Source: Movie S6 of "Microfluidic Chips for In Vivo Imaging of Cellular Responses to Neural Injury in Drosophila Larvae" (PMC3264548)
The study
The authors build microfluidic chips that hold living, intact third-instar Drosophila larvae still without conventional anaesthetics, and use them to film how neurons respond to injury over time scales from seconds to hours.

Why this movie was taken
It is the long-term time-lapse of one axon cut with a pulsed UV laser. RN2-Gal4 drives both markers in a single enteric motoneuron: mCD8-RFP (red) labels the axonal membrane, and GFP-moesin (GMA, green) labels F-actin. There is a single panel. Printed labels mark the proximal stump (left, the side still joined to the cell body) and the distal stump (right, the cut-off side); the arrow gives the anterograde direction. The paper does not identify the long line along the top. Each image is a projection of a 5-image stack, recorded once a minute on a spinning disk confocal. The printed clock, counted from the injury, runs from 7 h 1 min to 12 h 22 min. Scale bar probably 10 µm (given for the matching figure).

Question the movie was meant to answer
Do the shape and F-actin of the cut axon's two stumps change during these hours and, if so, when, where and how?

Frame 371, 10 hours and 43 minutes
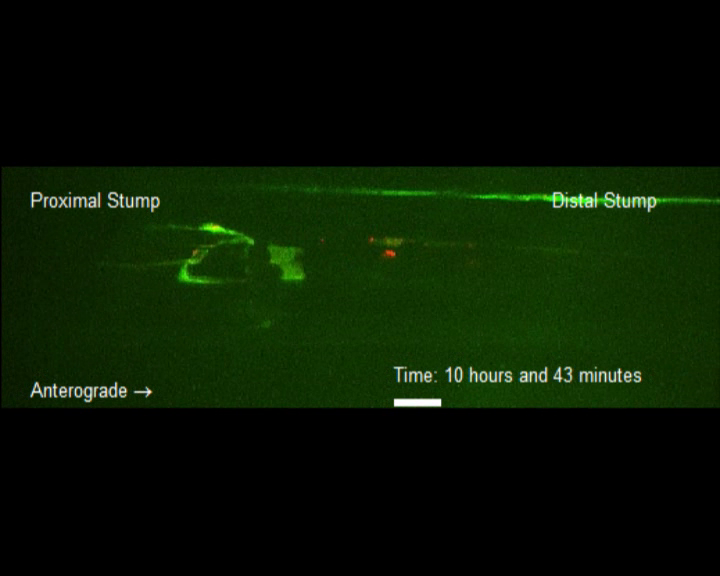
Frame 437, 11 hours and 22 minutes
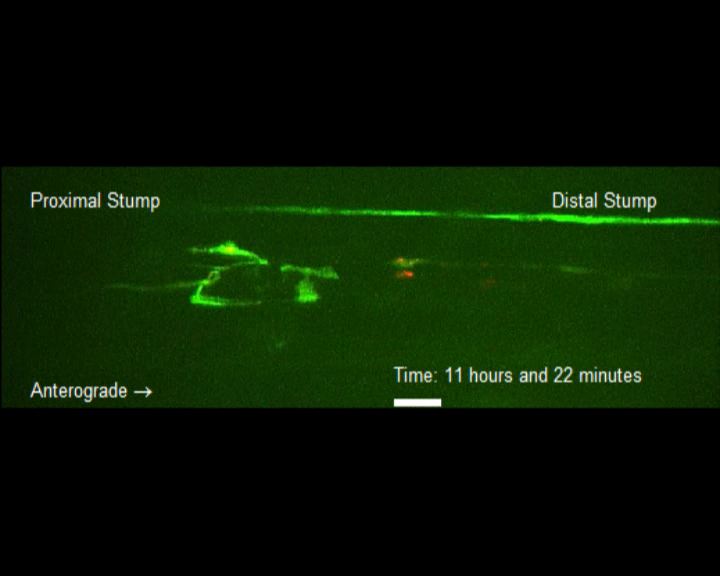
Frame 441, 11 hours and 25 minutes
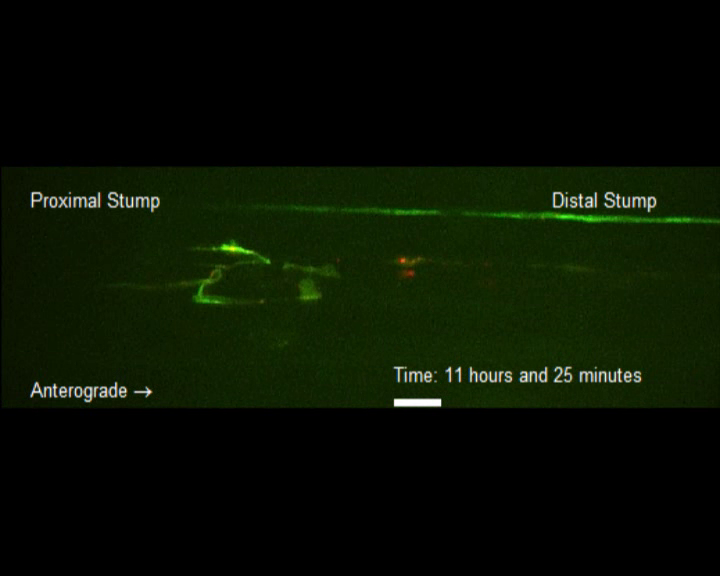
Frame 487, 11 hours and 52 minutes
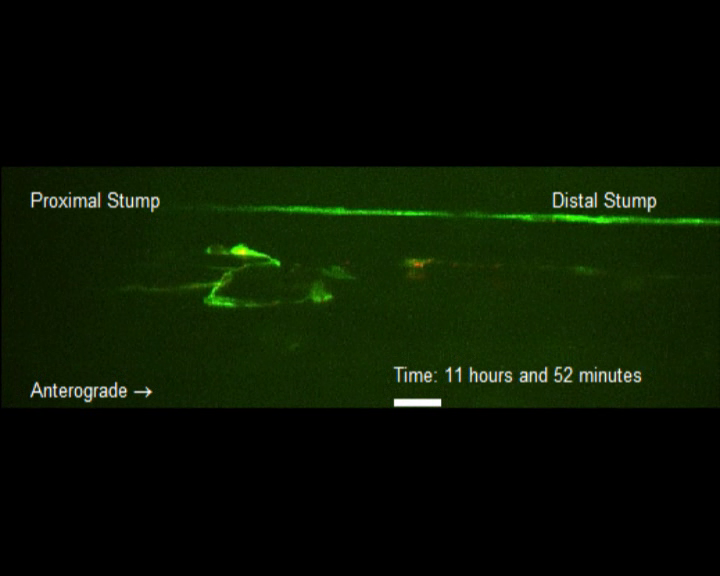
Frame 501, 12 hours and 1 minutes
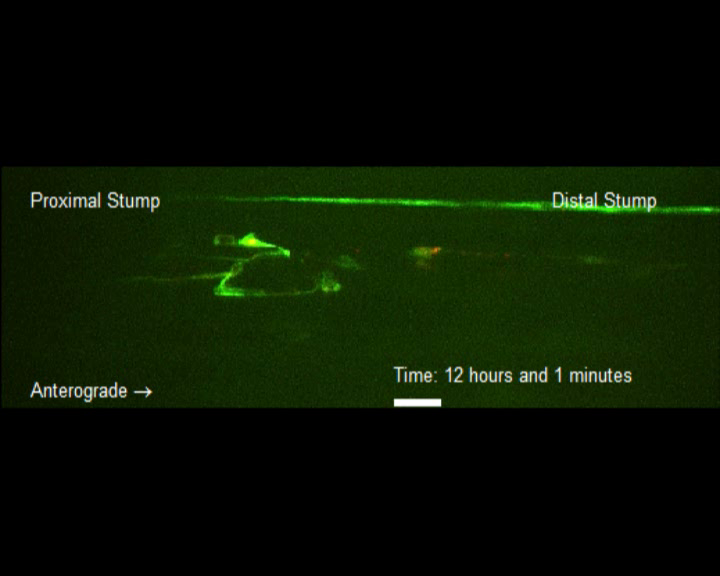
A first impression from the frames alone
The proximal arm grows beside the first distal bead, then stops level with it. Seen: after about 10 h 43 min the far proximal bulb sends an arm out of its upper corner. The arm first lies nearer the upper distal row, then runs almost parallel to it. By about 11 h 8 min its tip is level with the leading distal bead, roughly 2-3 µm to the side in projection. From about 11 h 25 min to 12 h 1 min tip and bead stay side by side while the arm loses its rear and dims. My earlier statement that the front approached without bridging the gap missed this alignment. Inference: the arm may follow the old axon track or sheath, and stopping at the first remnant could reflect contact, adhesion or a physical block. Severed-axon fusion is known in C. elegans, but nothing here shows fusion. Depth separation and coincidence remain possible.

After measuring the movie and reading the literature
Regrowing arm slides past a leftover, then stalls
In one fly larva, a thin arm from a regrowing cut axon drew level with an isolated leftover dot of the dying far half, about 3 µm to its side, slowed by only a fifth, went 1-2 µm further, and then stalled and faded.

What cannot be tested comes first. The file holds one arm, one bead and one larva, flattened from five optical planes. Depth, repetition and contact cannot be measured, and the paper's other movies do not show sprouting.

What is seen. In the last hour and a half, the far, actin-rich part of the proximal sprout sends a narrow arm from its upper distal corner. Measured against the small red bead ahead of the upper distal row, the tip starts 3.3 µm short at about 10:43, draws level at about 11:05-11:17 depending on the edge chosen, and comes to rest by about 11:32. At rest it lies 1-2 µm beyond the bead by all five edge definitions, about 3.2 µm to the side. The nearest edge of the arm comes to 1.5-1.8 µm from the bead centre, with no clear green bridge. The arm then loses its rear and dims.

What counts against a simple 'passes freely' reading. The tip slows by about a fifth as it passes (0.10 to 0.08 µm per minute). Most of the overshoot is measured after a sharp dimming of the picture at frame 437. One brightness-dependent contour gives an overshoot of only 0.4 µm and later retreats. The tip is visibly still advancing between frames 438 and 457, so I keep the overshoot, but its size is uncertain.

What this says about cause. A hard block at the bead is unlikely, because the arm goes past it with a gap to the side. Side adhesion or longer-range repulsion remains possible. The lower edge of the same body stands still for about two hours with only weak red ahead of it, so standing still is not peculiar to the arm beside the bead. The bead is itself an outlier: its gap to the next bead had widened from about 4 to 10 µm, so the arm never neared the main upper row. By the end the tip lies nearer the extrapolated lower row. Guidance by the old nerve sheath is inferred; no sheath is labelled.

The paper already states that the proximal stump never contacts the distal stump and may be repelled. Figures 4, S3 and S5 do not measure this arm; Figure 4 ends at its early stage, under a 12:00 label that matches about 10:55 on the movie clock. The nearest outside result is zebrafish axons growing past persisting distal segments without fusing, 7 of 7. What is left as new is one measured path in one fly axon: ordinary, and of modest interest.

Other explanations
1. Contact, adhesion or physical block by the leading remnant, about 12%. For: nearest edge 1.5-1.8 µm, slowing by about 20%, stall within 2 µm along the axis. Against: overshoot and persistent side gap. An adhesion to the arm's side lobe, the part nearest the bead, is not excluded.
2. Repulsion by the distal stump, the authors' suggestion, about 13%. For: slowing, stall about 8 µm short of the main upper row, side offset growing slightly (2.9 to 3.4 µm). Against: the arm grows toward and past one remnant. Longer-range repulsion cannot be tested here.
3. Focus or display artefact for the stall, about 10%. For: jumps at frames 332 and 437, late retreat of brightness-dependent edges. Against: growth before 437 is steady in one setting, and the plateau appears with arm-normalised edges within one later setting.
4. The far body is a detached piece or another labelled cell, not the axon's own sprout, about 5%. It is joined to the loop by faint threads only from about frame 331. This would change the biology, not the geometry.

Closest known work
PMC3264548 (opened, source): same movie; sprouting without distal contact, repulsion proposed. Left over: this arm's measured path, overshoot and stall.
PMC7382949 (opened; nearest outside paper): in Sarm1-mutant zebrafish, lateral-line axons grew past persisting distal segments with no fusion, N=7. Same: passing a distal remnant without joining. Differs: vertebrate, non-degrading distal axon, growth that goes on to reinnervate rather than stalling.
PMC3780720 (opened, passages): zebrafish lateral-line axons regrow along the original path, about 0.5 µm/min, but only after debris is cleared; without Schwann cells many stray. Differs: here growth is about 0.1 µm/min with remnants present.
PMC5561650 (opened, passages): Drosophila sensory axons can regrow from the stump; no remnant encounter in the passages read.
PMC10167995, PMC7255867 (search abstracts only): regenerative axonal fusion in C. elegans, the opposite outcome.

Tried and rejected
Arm growth as tissue drift: rejected, growth remains in the bead frame. Exact stop at the bead: rejected, 5 of 5 edge definitions overshoot at frames 457-473, but the size depends on threshold. 'Does not slow': my earlier wording, rejected by a check (20% slowing). 'Three hours' for the stationary body edge: my error, it is about two. Green bridge to the bead: no clear one; up to about 7 units at the bead against 24-49 in the arm, and about 0-5 later, which may be blur. Upper process end as a stationary control: dropped, its detection jumps between -68 and -51 px as the arm enters the window. Published Drosophila sprout stopping at a distal remnant: none found in 7 searches, which cover titles and abstracts only.

